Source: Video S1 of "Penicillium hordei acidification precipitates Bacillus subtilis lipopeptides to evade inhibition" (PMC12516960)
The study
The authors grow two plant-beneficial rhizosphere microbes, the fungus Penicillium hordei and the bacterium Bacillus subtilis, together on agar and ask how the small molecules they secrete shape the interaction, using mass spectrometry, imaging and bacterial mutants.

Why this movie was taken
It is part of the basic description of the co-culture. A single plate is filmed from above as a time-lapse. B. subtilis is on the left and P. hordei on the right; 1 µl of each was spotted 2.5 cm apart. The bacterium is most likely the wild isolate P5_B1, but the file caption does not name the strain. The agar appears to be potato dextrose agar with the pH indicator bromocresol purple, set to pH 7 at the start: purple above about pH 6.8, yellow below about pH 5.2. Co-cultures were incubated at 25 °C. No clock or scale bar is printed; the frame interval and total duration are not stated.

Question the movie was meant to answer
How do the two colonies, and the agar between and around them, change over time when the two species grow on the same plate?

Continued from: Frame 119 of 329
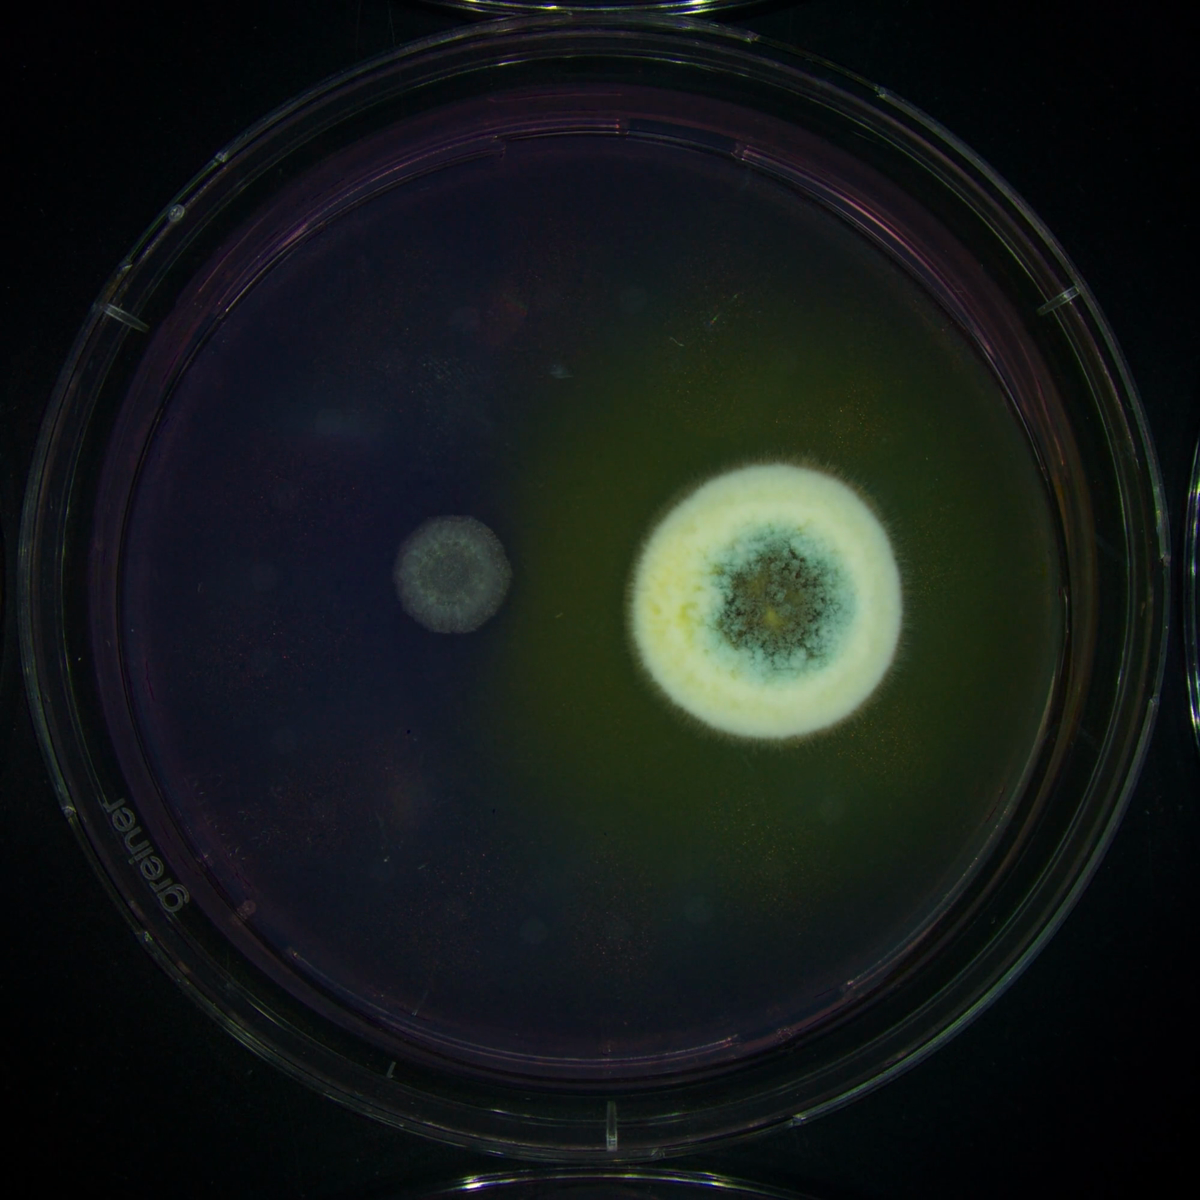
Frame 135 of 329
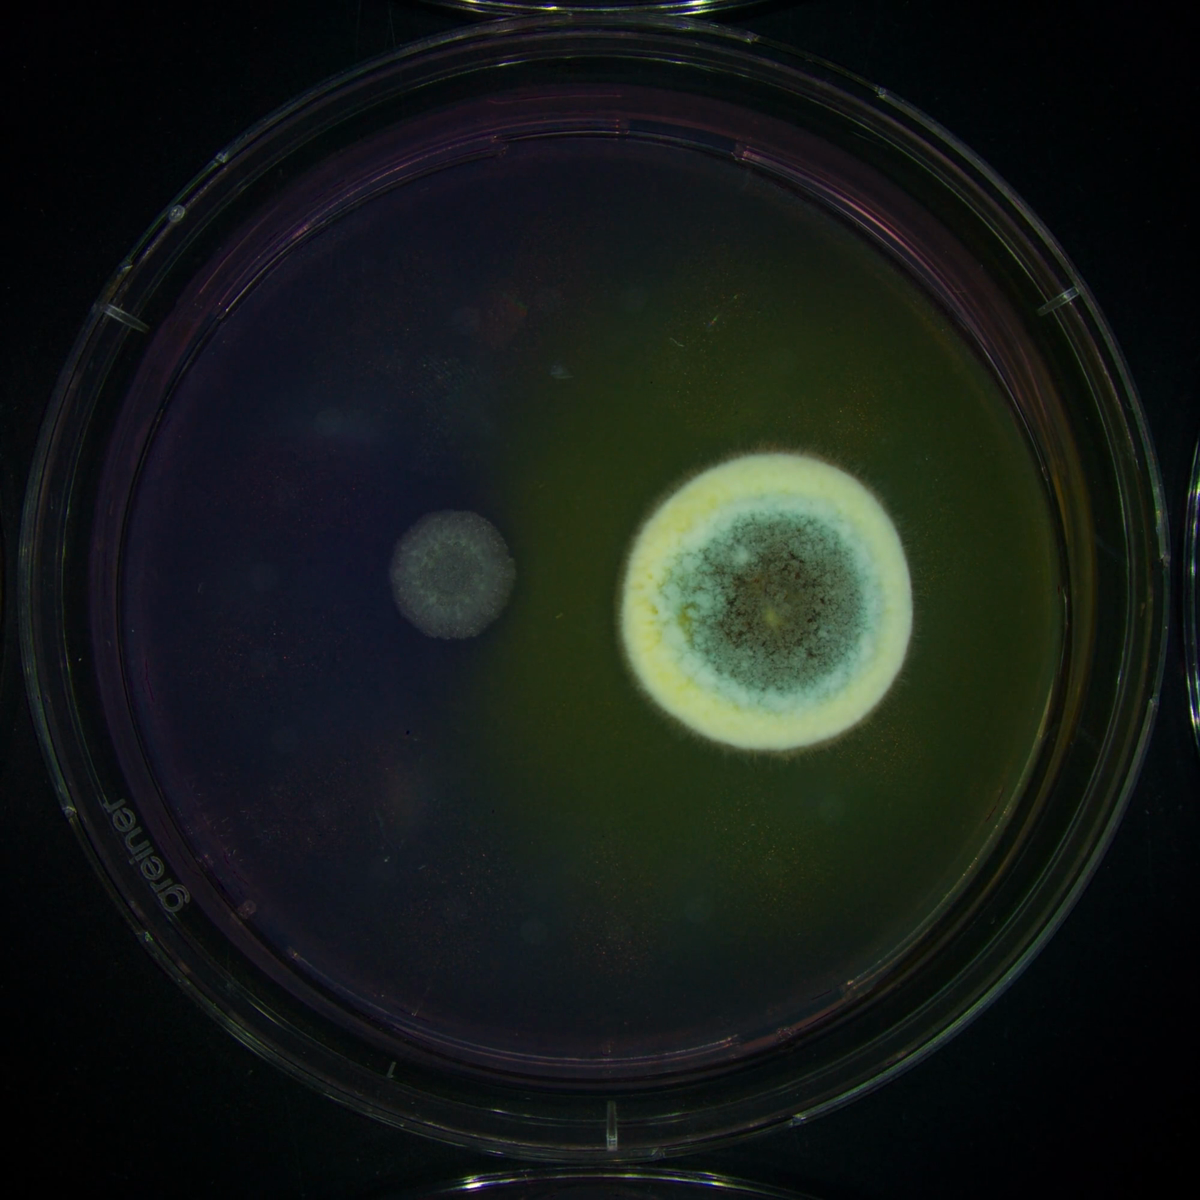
P. hordei is now sporulating across most of its colony, including the flank facing B. subtilis, so conidiation there was delayed rather than blocked. From about frame 122, pale pigmented patches appear among the facing flank's coloured flecks and link up. By frame 135 the probable conidial zone reaches about 8.5 mm from the inoculation point on both sides, nearly erasing the asymmetry I stressed earlier. The facing sector still looks patchier and paler, as expected of younger conidia, so a bacterial effect remains possible but weaker. The dark centre becomes more uniform as conidia ripen, and the sterile rim yellows, through pigment or absorbed dye.

Tip growth continues, from about 21.5 to 23 mm. B. subtilis widens only slightly, from about 9.5 to 10 mm, without losing its round shape. Bromocresol purple shows the acid front at its near margin but barely moving past it; bacterial neutralisation could hold it there, or a flattening diffusion gradient.

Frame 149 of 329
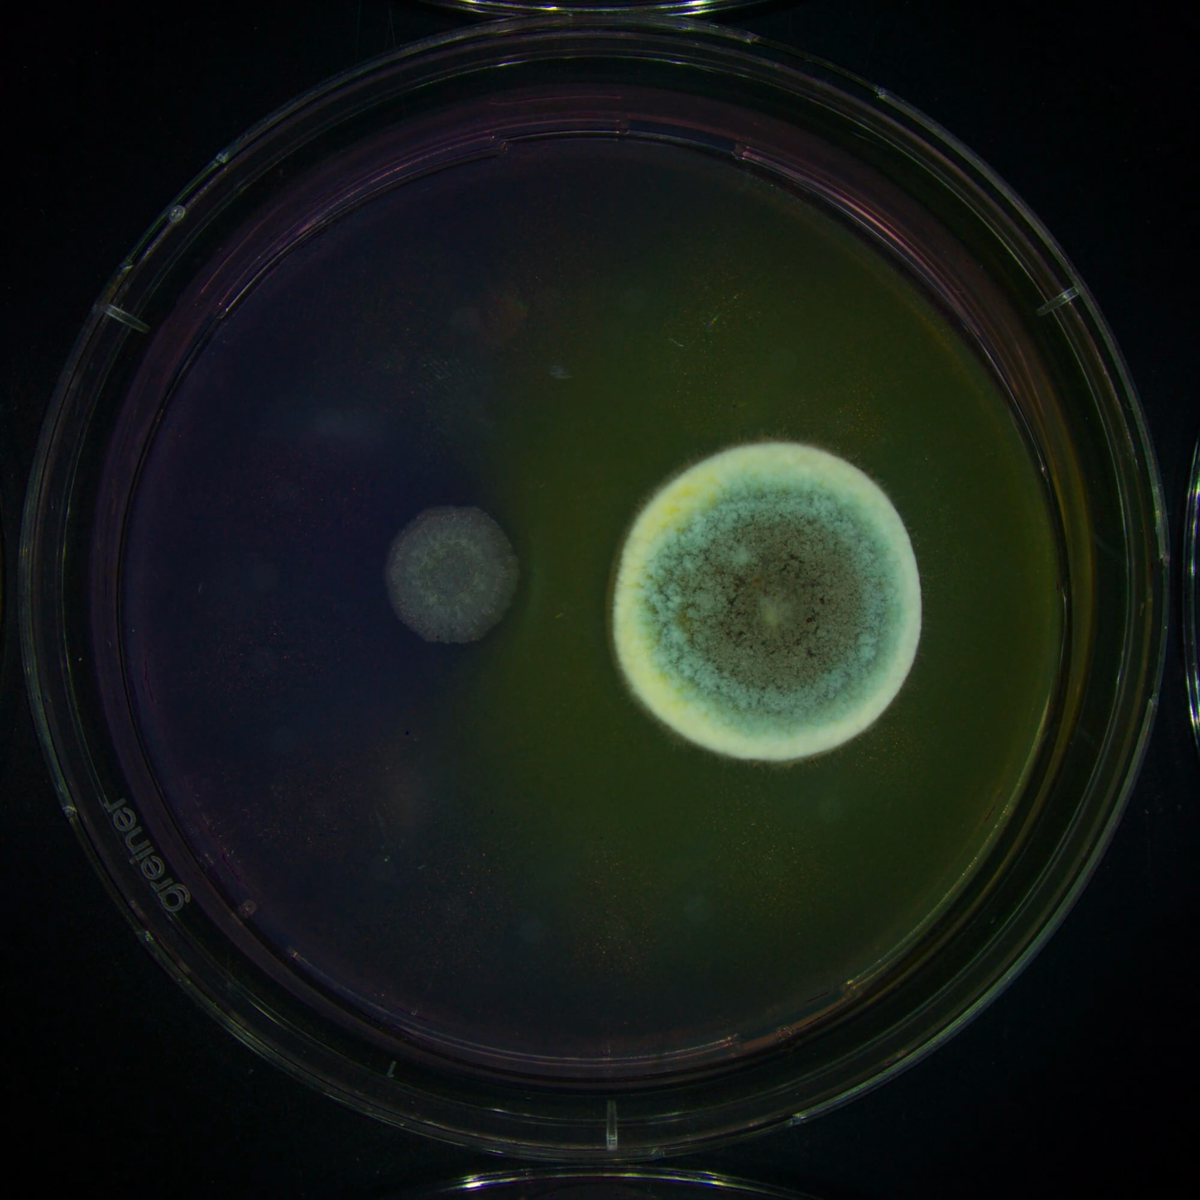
P. hordei is converting mycelium into probable conidia faster than its tips add new mycelium, so its sterile rim narrows. The colony widens from about 22.5 to 24 mm, but the pigmented zone now reaches about 10 mm from the inoculation point, leaving roughly 2 mm of sterile rim on the flank away from B. subtilis. The dark, ripened area expands behind it, consistent with younger conidia accumulating wall pigment.

The facing flank now carries probable conidia almost as far out, but its rim stays patchy and strongly yellowed while the rest pales. That makes simple dye uptake a weaker explanation, since acidic agar surrounds the fungus, and favours locally altered pigment metabolism, possibly bacterially induced.

B. subtilis widens slightly, to about 10.5 mm, leaving a gap of about 7 mm. Bromocresol purple shows acid creeping forward on either side of the bacterium while the front stays near its margin, which tentatively favours bacterial neutralisation over a flattening gradient alone.

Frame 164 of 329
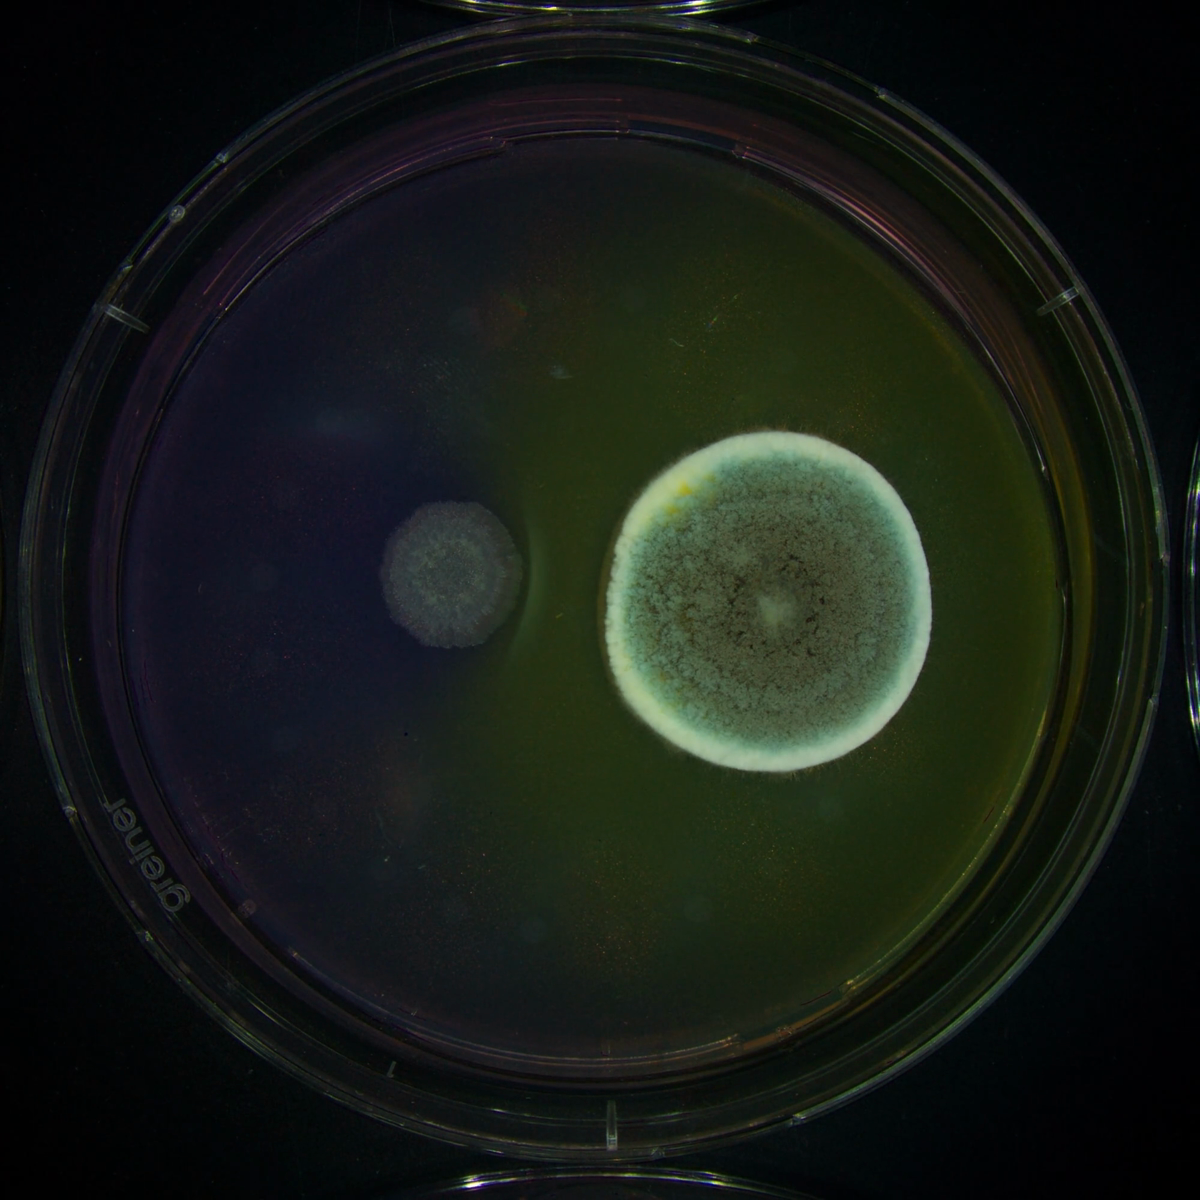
A new interaction product seems to be forming where the secretions of the two colonies meet. Barely discernible at the start of this interval, a thin pale crescent becomes unmistakable by about frame 157, in the agar roughly 0.7 to 1 mm beyond the *B. subtilis* margin facing the fungus, and it then sharpens. It curves around the bacterium, lies at the edge of the acidified agar and appears before contact, which suggests a bacterial compound precipitating as it diffuses into acid. Surfactin is a plausible candidate: its acidic residues lose charge and solubility at low pH, and it is recovered from broth by acidifying to pH 4 (PMC9694401). A fungal product reacting with a bacterial one is also possible, and the movie cannot identify the material.

*P. hordei* continues to ripen its probable conidia, leaving a sterile rim about 1.5 mm wide. Its white margin now advances slightly less toward the bacterium, about 0.5 mm against about 0.7 mm elsewhere, a first hint of restraint. The yellowing of the facing rim fades to a local patch, so the pigment response I favoured was largely transient. The fungus widens to about 25 mm and *B. subtilis* to about 11 mm, leaving a gap of about 6.5 mm.

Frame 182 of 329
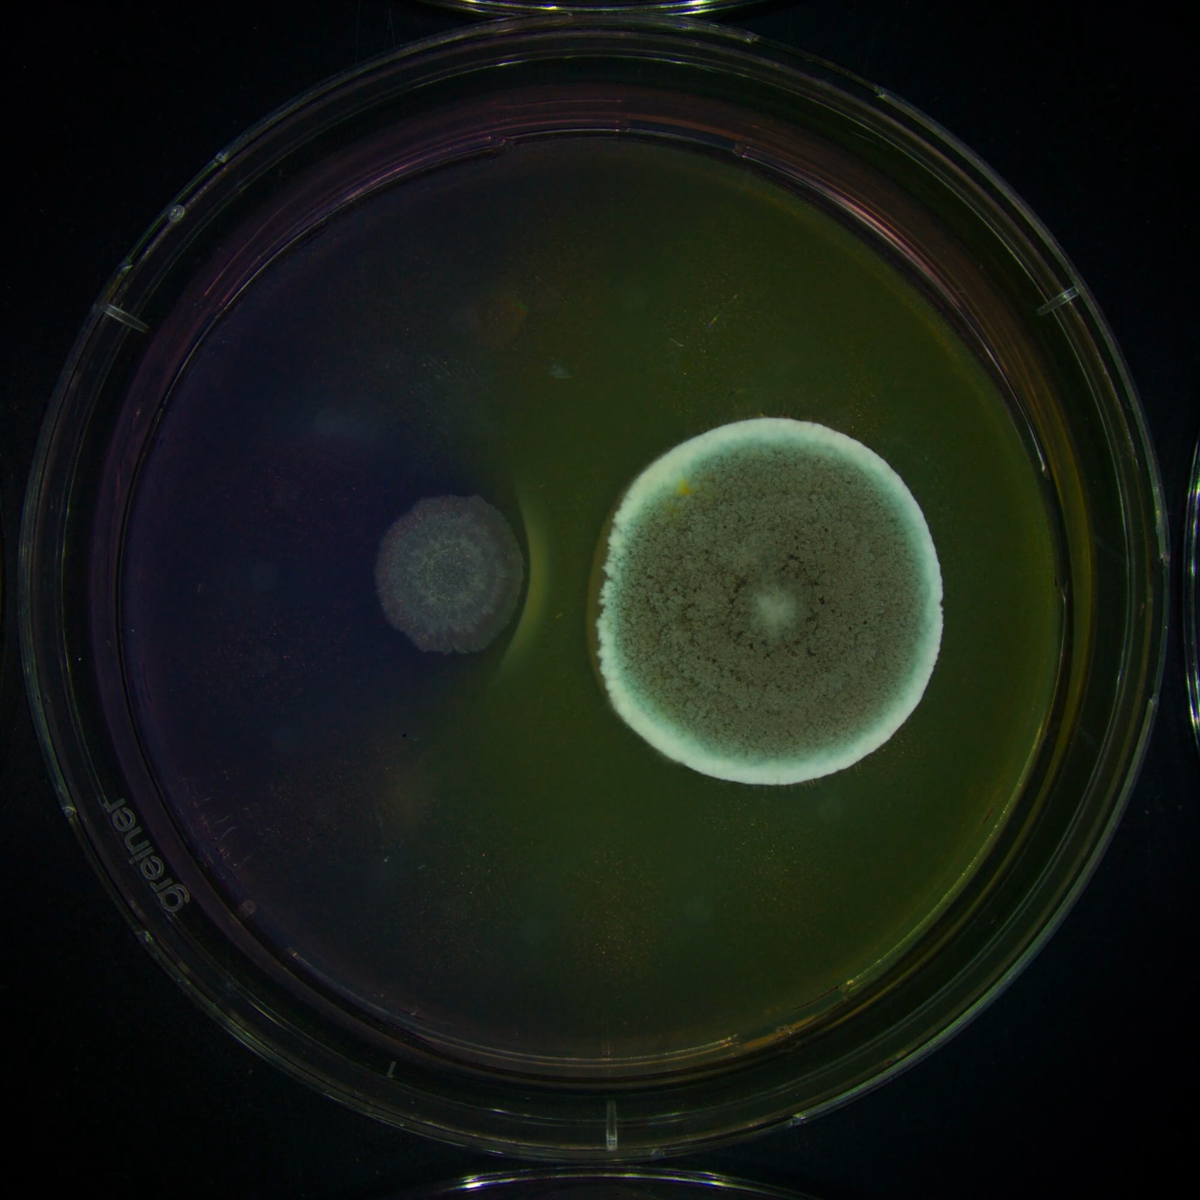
The material between the colonies is still accumulating, and the *P. hordei* margin facing *B. subtilis* now clearly lags in building white mycelium. The pale crescent sharpens and lengthens around the bacterium but barely moves, as expected if an outward-diffusing compound keeps precipitating at one fixed chemical boundary. This supports my precipitation reading without identifying the compound. Bromocresol purple shows the bacterial side still less acidic, so the pH step that could drive precipitation persists.

The facing white margin becomes notched and slightly flattened, while the rest stays smoother. It advances about 0.5 mm, against 0.9 to 1 mm elsewhere. A thin brownish border just outside it, possibly submerged hyphae or pigment, moves about 0.8 mm, so the outermost front is less affected than the white mycelium behind it. Diffusible bacterial antifungals, perhaps fengycin-type lipopeptides, could be slowing aerial growth, though local nutrient depletion could do the same.

Conidia ripen almost to the rim elsewhere, and a small white tuft, probably new aerial hyphae, spreads at the inoculation point. *B. subtilis* widens to about 12 mm, mostly away from the fungus, leaving a gap of roughly 5.5 mm.

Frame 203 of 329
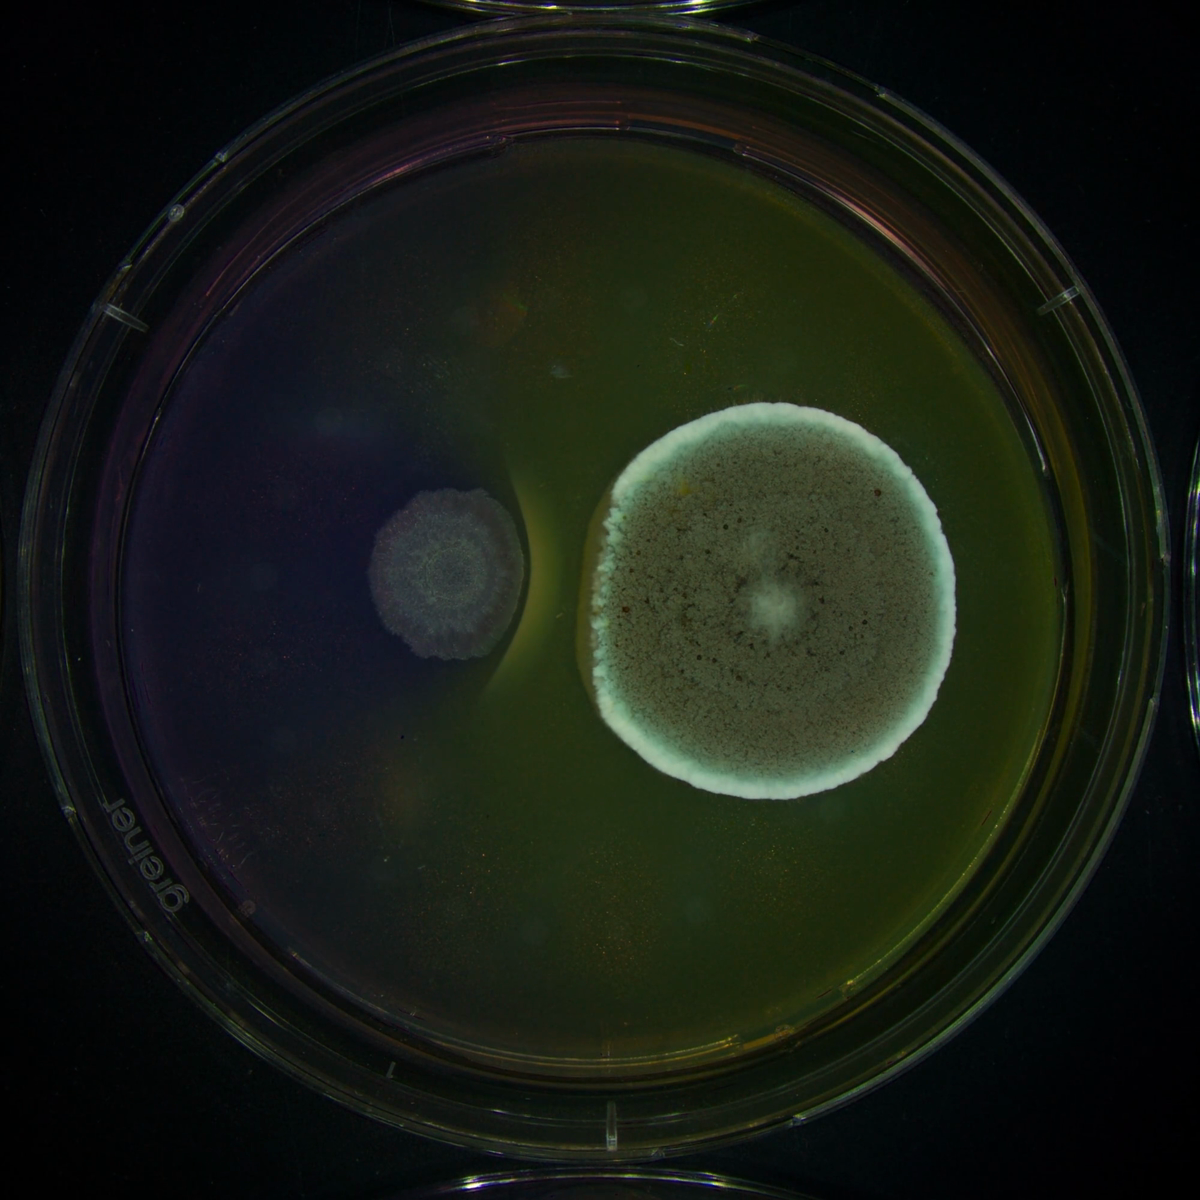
*P. hordei* is now lagging in white mycelium on the flank facing *B. subtilis*, while its outermost front still advances. The facing white margin moves only about 0.5 to 0.6 mm, against 1 to 1.2 mm elsewhere, so it becomes a longer, nearly straight, lobed edge. The brownish border outside it advances about 0.8 mm and widens to about 1 mm. Thin or submerged hyphae that fail to form aerial mycelium would fit, though diffusing pigment remains possible. Spent nutrients explain the lag less well now, since the border keeps advancing; bacterial antifungals are probable, but unproven.

The crescent brightens and broadens toward the fungus while its bacterial edge stays nearly fixed. Precipitation therefore probably continues into the acidic agar, which modifies my picture of a single fixed boundary.

*B. subtilis* reaches about 12 to 13 mm, spreading about 0.5 mm away from the fungus but only about 0.1 to 0.2 mm toward it, so the restraint may be mutual. A few dark dots newly appear on the sporulating mycelium, probably exudate droplets, and the central white tuft keeps enlarging.

